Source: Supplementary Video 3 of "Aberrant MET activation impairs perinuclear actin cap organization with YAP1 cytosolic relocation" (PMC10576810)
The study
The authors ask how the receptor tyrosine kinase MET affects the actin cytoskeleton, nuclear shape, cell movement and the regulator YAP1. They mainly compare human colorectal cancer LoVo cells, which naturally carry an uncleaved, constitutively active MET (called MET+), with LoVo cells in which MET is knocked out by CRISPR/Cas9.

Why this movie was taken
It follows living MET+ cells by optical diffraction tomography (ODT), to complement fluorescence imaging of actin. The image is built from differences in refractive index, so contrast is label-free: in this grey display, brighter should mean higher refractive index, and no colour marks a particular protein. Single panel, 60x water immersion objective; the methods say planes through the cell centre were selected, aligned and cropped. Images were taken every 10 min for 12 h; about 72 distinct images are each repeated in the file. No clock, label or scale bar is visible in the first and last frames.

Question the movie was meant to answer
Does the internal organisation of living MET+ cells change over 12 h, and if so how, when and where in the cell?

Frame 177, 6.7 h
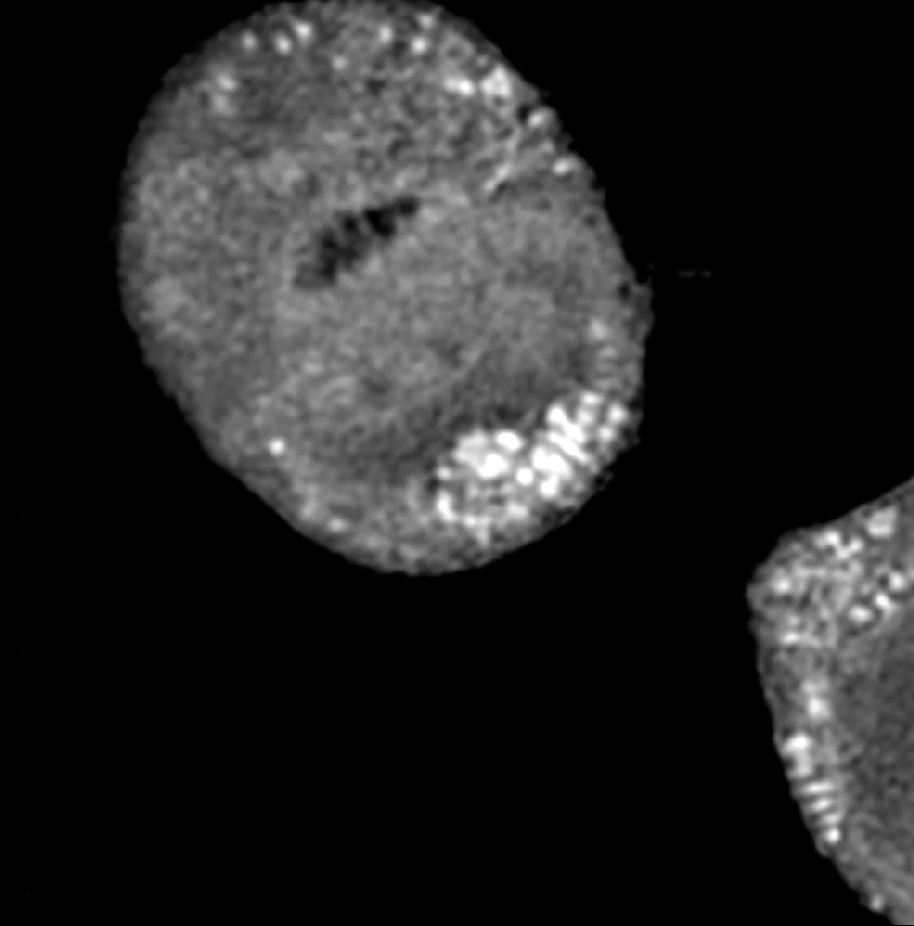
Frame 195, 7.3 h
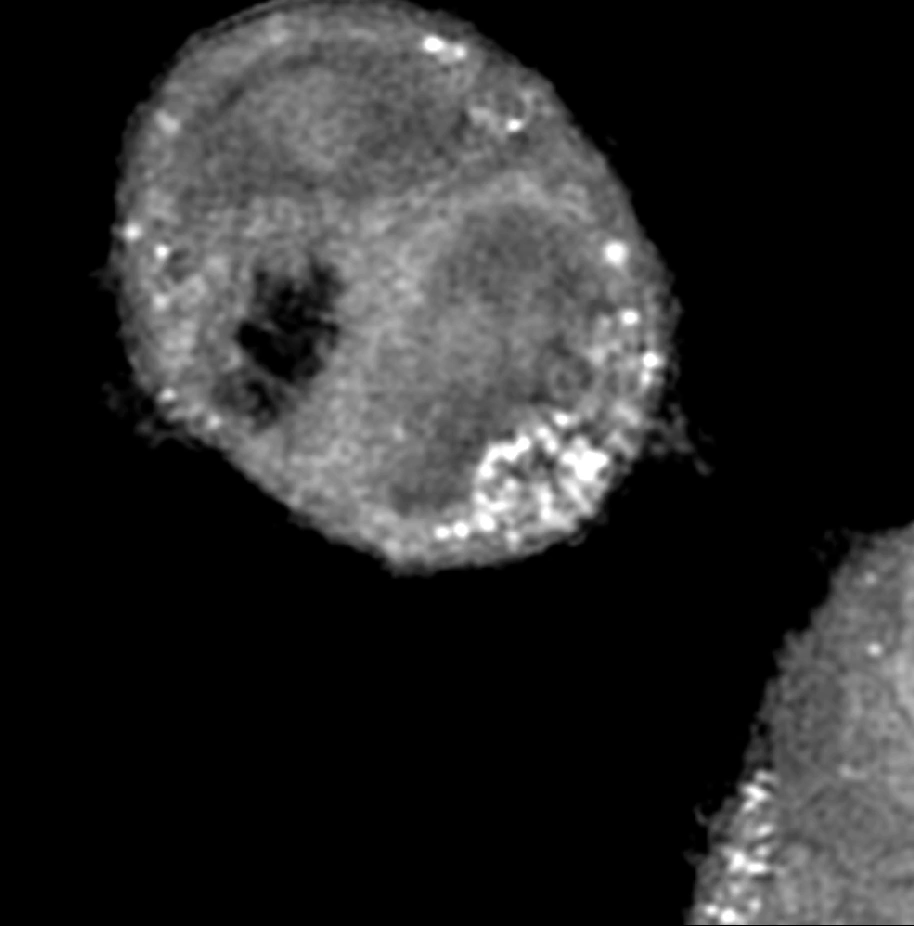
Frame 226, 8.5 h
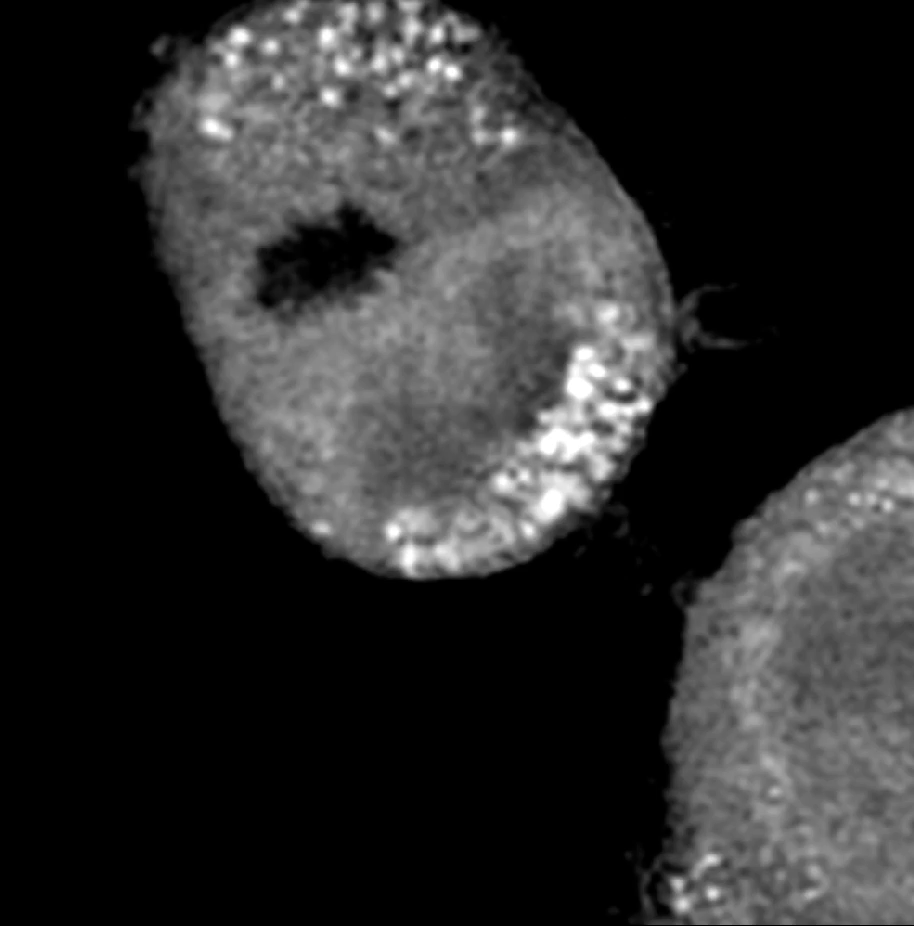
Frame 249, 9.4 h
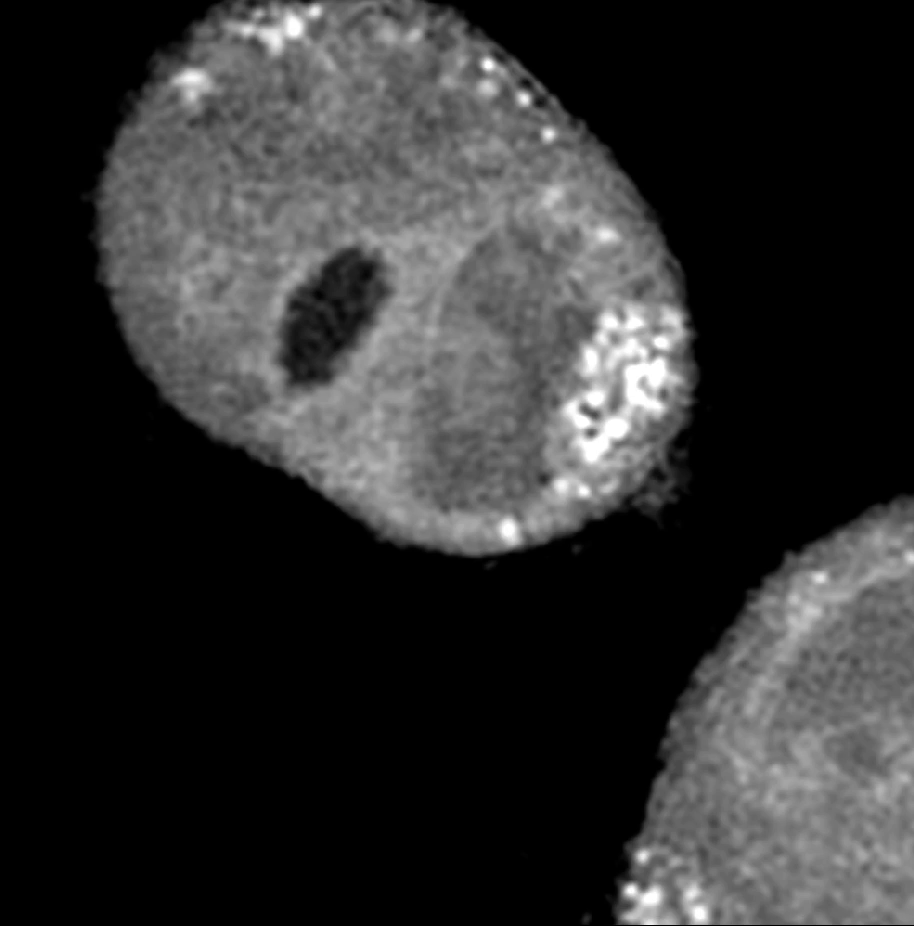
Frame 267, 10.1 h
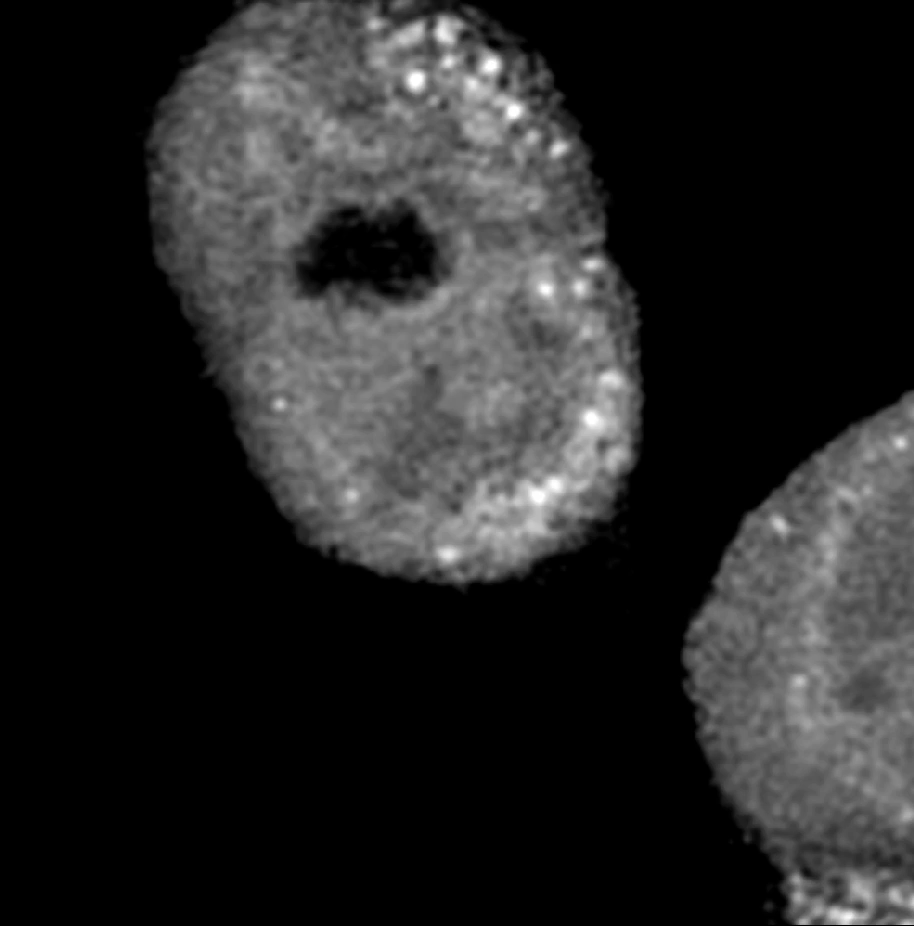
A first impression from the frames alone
The cavity repeatedly fills and shrinks without a visible opening. Seen: the cavity is narrow at 6.9 h, broad at 7.2 h, narrow at 7.5 h, very broad at 8.2 h, small at 9.2 h, broader at 9.9 h, narrow at 10.3 h, broad at 10.6 h, smaller at 11.2 h and broad at 11.6-12.0 h. Established: lumens elsewhere can cycle between slow filling by ion and water transport and fast loss through junctional leakage or contraction. Inference: a two-cell lumen may already behave as a leaky hydraulic oscillator. The intervals are irregular and too few to establish a period. Changes in section explain some swings, but the cavity also differs between sections with similar nuclei or granules.

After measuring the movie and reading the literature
Cavity size swings mostly follow the viewing plane
In one pair of living colon cancer cells, a dark hollow appears to grow and shrink up to fourfold, but 7 of 8 swings coincide with signs that the optical slice changed, so real filling and emptying is not shown.

Two LoVo MET+ cells sit together with a dark, low-index hollow near their contact. The first reader saw it broaden and narrow repeatedly. In the section shown, that is correct. The file has 72 separate images. From 7.2 h the hollow passes through four falls and four rises, between about 5,700 and 22,400 px, roughly 6 to 25 square micrometres. The swings form smooth runs that shuffled data would not give.

Whether the hollow fills and empties is not shown. The decisive test, its volume in three dimensions, cannot be run: the film shows one plane per time point, chosen by the authors each time. Indirect tests mostly go against filling. Cell brightness and bright granules, which report which slice is seen, each move with the hollow in 7 of 8 swings; the pair's outline does so in 6 of 8. Step by step the correlations are 0.60 and 0.52. Most of the largest fall, frames 217 to 231, happens while all three measures fall. The one swing that runs against brightness and granules, frames 280 to 298, is only 1.6-fold, no more than the 1.7-fold variation of a vacuole in one MET+ cell of Video 4.

Some measurements favour real change. Frames 217 and 249 are matched in brightness, granules and outline, yet the hollow differs threefold; 12 of the 40 best-matched pairs differ more than 1.5-fold. After section measures are removed, the residual is still smooth (0.55). I therefore leave about 37% for real change of shape or volume, and commit to the viewing plane as the main cause at about 60%.

The proposed leaky oscillator fits least well. It should fill slowly and empty suddenly. Here 3 of 4 rises and 1 of 4 declines contain a large single step, the reverse, though the numbers are too small to test. No opening is seen, but leaks out of plane are untested.

The paper describes an actin patch maturing progressively by 12 h. Fig 2g shows broad, small and broad hollows without comment, and its '5:30' panel looks like the image at 7:20. Supp Fig 3 gives orthogonal planes at one time only.

Cycles of lumen growth and collapse are published in organoids. A two-cell version in colorectal cancer cells would be the only new part, and it rests on one doublet. The original tomograms would settle it: measure hollow and doublet volume at every time point.

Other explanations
1. Real change of shape or volume as the main cause: about 37%. For: matched pairs that still differ, residual autocorrelation, both axes shrink at f217-244 (6.6 x 4.8 to 4.2 x 2.0 um). Against: the 7 of 8 count; an off-centre cut of an ellipsoid also shrinks both axes; the single swing clearly independent of level and granules (f280-298, 1.6-fold) lies within the range of the Video 4 vacuole.
Within this 37% (not additional):
1a. Leaky hydraulic oscillator, slow fill and sudden loss: about 8%. Large steps are mainly upward (3 of 4 rises, 1 of 4 declines), which is the wrong way round; no leak seen, no period.
1b. Vacuole fusion, then contraction or resorption: about 12%. A row of dark spots precedes the single cavity in the earlier frames, but no vacuole was tracked joining it during a later rise.
1c. Shape change at constant volume: the remainder; untested.
2. Segmentation or display artefact alone: about 3%; three thresholds agree and the change is visible by eye.

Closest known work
Nearest, opened: PMC7903752. Pancreas and cholangiocarcinoma organoids expand, suddenly collapse and re-expand, more often when small, explained by osmotic secretion and rupture. Same: repeated growth and decline of a lumen. Differs: many cells, far larger, followed with light sheet and bright field, slow rise and sudden fall. Left as new, only if volume change were real: a two-cell version in colorectal cancer cells.
PMC8460836 (opened): lumens of MDCK spheroids, including two to three cells, are irregular, and pressure manipulation does not set their shape; ouabain raises variability in area, possibly freer fluctuation. No repeated filling over time in passages read.
PMC13547361 (opened): microvilli-rich vacuolar apical compartments fuse at the contact of MDCK doublets to start a lumen. Initiation only in passages read.
Ruiz-Herrero 2017 and Dasgupta 2018 were seen only as citations, not opened.

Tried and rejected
Registered image similarity as a section control: NCC 0.40-0.68, does not predict the size of area change (rho -0.20, p 0.28), so it is not used on either side. Multivariate step regression R2 0.30 against shuffle limit 0.36: not significant, although two single measures correlate. The zigzag of display level during f217-244, first taken as evidence for real shrinkage, was narrowed: most of that fall coincides with falling level. First Video 4 segmentations leaked outside the cell; only a check is used. No period was sought. Searches for two-cell lumen cycling gave no direct match, which is not proof of absence.

